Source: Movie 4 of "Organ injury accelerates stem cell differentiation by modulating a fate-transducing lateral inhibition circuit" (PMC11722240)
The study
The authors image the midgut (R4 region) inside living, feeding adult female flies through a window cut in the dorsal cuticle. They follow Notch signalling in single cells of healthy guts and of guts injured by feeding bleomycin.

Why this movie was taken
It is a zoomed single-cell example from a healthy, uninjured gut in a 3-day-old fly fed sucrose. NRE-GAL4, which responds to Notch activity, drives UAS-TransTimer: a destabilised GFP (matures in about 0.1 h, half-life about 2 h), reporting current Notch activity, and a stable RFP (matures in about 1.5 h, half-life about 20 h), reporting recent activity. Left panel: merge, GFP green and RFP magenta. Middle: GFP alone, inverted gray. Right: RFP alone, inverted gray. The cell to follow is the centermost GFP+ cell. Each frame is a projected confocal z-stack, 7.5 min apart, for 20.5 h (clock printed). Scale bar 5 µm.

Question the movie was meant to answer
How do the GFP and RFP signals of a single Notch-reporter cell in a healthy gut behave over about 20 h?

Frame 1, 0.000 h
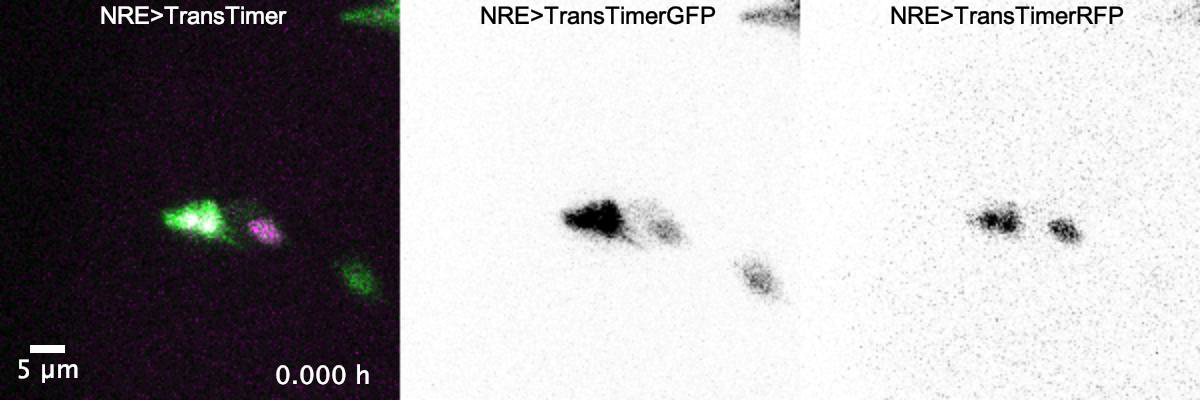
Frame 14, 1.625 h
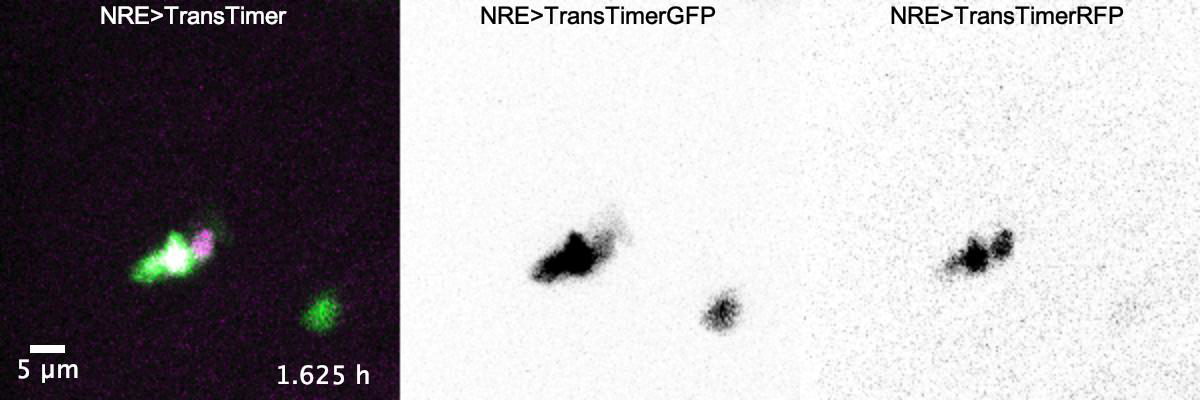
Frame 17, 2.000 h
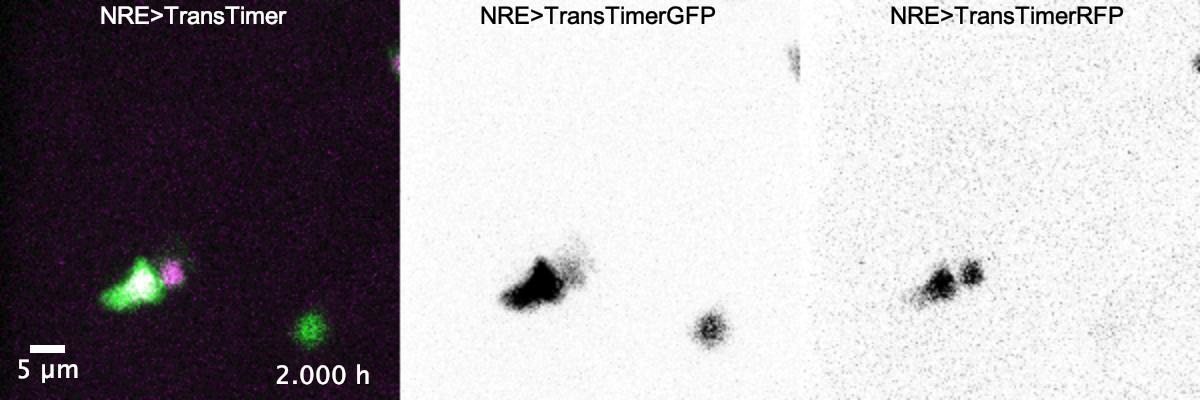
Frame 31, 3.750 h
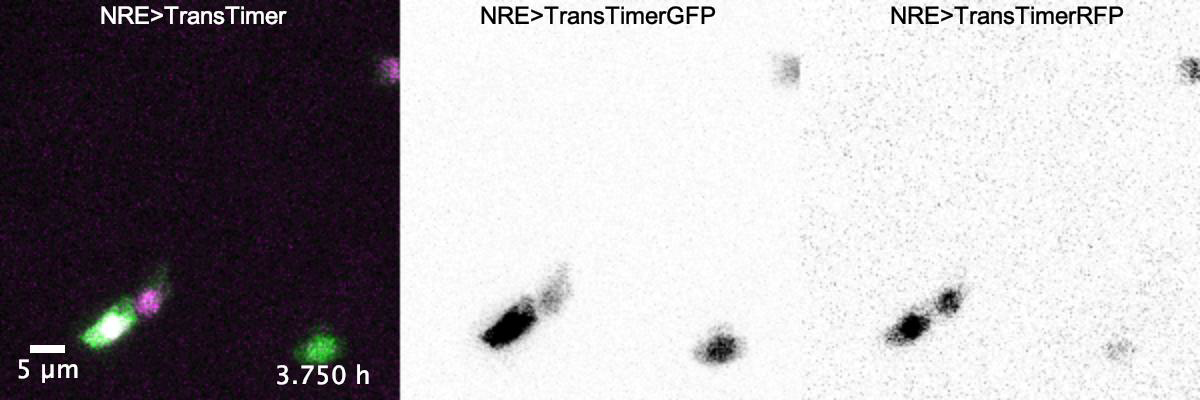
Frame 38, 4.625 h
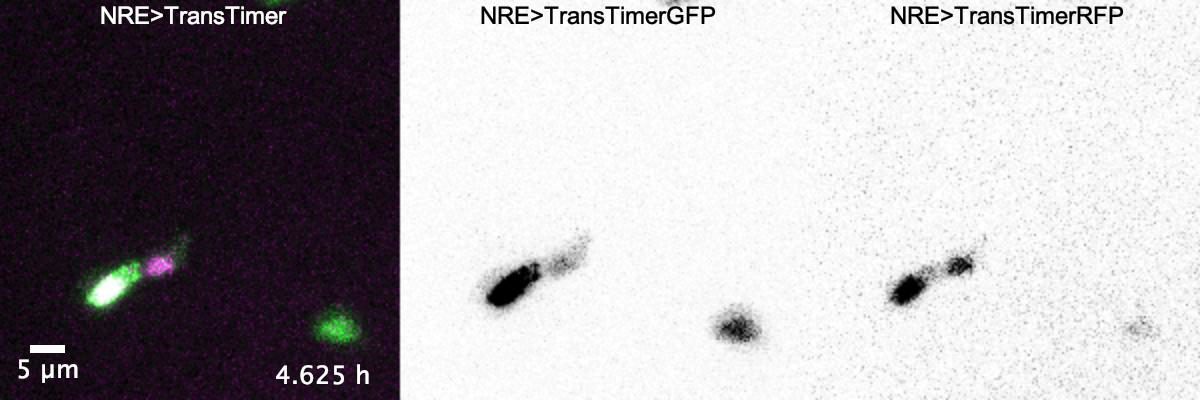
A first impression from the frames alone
Two closely apposed cells diverge: one keeps Notch on while the other runs down, as if a lateral-inhibition decision were finishing. Seen: both start with similar RFP. One stays GFP-high, while the other goes from faint GFP to a trace, and they stay about 4-10 µm apart throughout. Similar RFP implies both signalled in the recent past. Inference: the neighbour may have lost Notch activity and could itself now be presenting Delta to the central cell, so the pair would be resolving into sender and receiver. An unlabelled stem cell touching only the central cell would explain the same pattern, because reporter-negative cells are invisible here.

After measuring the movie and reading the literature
Neighbouring gut cells with different Notch histories
In one pair of cells in a healthy fly gut, one cell keeps strong Notch reporter signal for 20 hours while its small neighbour, already weaker at the start, slowly fades; the movie cannot show which cell, if either, sends the signal.

What is untested comes first: no Delta, stem-cell, endocrine or membrane marker and no ablation exist for this pair, so who signals to whom cannot be decided here. Everything concerns one pair in one gut.

Notch activity sorts fly gut progenitors: cells with high Notch become enteroblasts, while Delta-bearing partners stay stem cells. The first reader saw a Notch-high cell beside a fading one and suggested that a sender-receiver decision was finishing.

The observation holds for 1 of 1 pair. The cells stay 3.6-10.4 µm apart (median 7.0) in all 165 frames. Neighbour RFP starts at 0.80-0.86 of the central cell's and ends at 0.30; relative GFP falls from 0.39 to 0.07. The central cell is clipped on the display, but the paper's trace shows it sustained.

GFP is already at least 2.5-fold unequal at time zero, so the split preceded filming. The neighbour's GFP halves in about 7 h and its RFP in about 12 h. Destabilised GFP should halve in about 2 h, so reporter production dwindles gradually, through lingering GAL4 or weak Notch. Bleed-through is small at 0-1, 5-10 and 19.6-20.6 h, but could supply up to half of the neighbour's faint GFP at 15-19 h. Cell 1 gains RFP in the same field for the first 10 h, which excludes uniform fading then; later there is no such control, and an RFP half-life under 20 h suggests some bleaching or depth loss.

Several results go against a sender-receiver reading: the central trace shows no net rise, contact is inferred in only 31% of frames by the published 6 µm rule, and RFP-only cells are not enriched near GFP-positive cells in either whole-gut movie, and are fewer than chance in one frame. One of three other zooms has a similar pair, by eye. Some results go against my own reading: the central trace partly recovers after 12 h, and the neighbour's nucleus stays about 3 µm FWHM, below the 5-5.6 µm of the maturing Cell 4, so enterocyte maturation is not seen. The central nucleus is small too, so size does not settle fate.

My inference (about 0.5) is two neighbours at different stages, with an unlabelled stem cell possibly sustaining the central one. Sending by the neighbour stays possible (about 0.2).

FlyVAB, the nearest paper opened, reported NRE-GFP rising in enteroblasts attached to a stem cell and falling in detached ones. The source paper shows this neighbour in Fig. 4g, unoutlined and untraced, and remarks on differing patterns among neighbouring cells. What remains new is a fine-grained record of one more case.

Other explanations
1. Lateral inhibition within the pair, neighbour becoming or already the Delta sender: about 0.2. For: similar RFP at t=0, persistent proximity, opposite reporter states, late recovery of the central trace. Against: GFP unequal from t=0, no net central rise, slow fade, contact inferred in only 31% of frames, Delta unseen. A decision completed before filming is not excluded.
2. Neighbour is an enteroendocrine cell or precursor after brief Notch: about 0.15. For: small compact nucleus. Against: no Prospero marker; untested.
3. Imaging effect (bleed-through, bleaching, depth) explains the whole divergence: about 0.05. For: possible bleed-through at 15-19 h; RFP half-life under nominal; no field control after 10 h. Against: low halo at 0-1, 5-10 and 19.6-20.6 h; Cell 1 RFP rises to 10 h. Bleed-through would also hide, not create, the GFP loss.
4. Unrelated lineages side by side by chance: about 0.1. For: no enrichment of RFP-only cells near GFP+ cells. Against: they stay together for 20.5 h, though so would neighbours in a static epithelium.

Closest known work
Nearest: PMC8546075 (FlyVAB, opened): in living young flies NRE-GFP slowly rises in EBs attached to an ISC and falls in detached EBs; ISC-EB-EB clusters seen. Same: live, opposite Notch-reporter trends in progenitors. Differs: 1-2 day sampling with the ISC labelled. Left as new: only a 7.5-min, two-colour record of one pair, without the labels needed for a mechanism.
PMC6277200 (Martin 2018, opened): inter-nuclear distance under 6 µm means contact, 6-15.5 indeterminate; Notch activation did not correlate with sibling contact; 1 of 18 sibling pairs became asymmetric. Differs: follows onset from birth, not run-down.
PMC6523041 (search abstract only): Gro/CtBP in ISC-EB lateral inhibition.
PMC11722240 (source, opened): lateral-inhibition model and TransTimer phases.

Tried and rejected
First tracker lost frames 60-72; replaced. First pixel scale included the bar's text; corrected. The Movie 1 proximity test in a check included a textured RFP patch outside the gut; repeated without it. A check returned no output. Movie 1 decay control failed: only 3 long tracks (two with RFP nearly flat, slightly falling or rising; one falling with RFP half-life 8 h), too few for a baseline; two of three keep RFP, so neither supports nor excludes bleaching here. The Movie 5 tracker jumped between cells; its numbers are used only loosely. RFP size fits cover 58 well-separated frames.

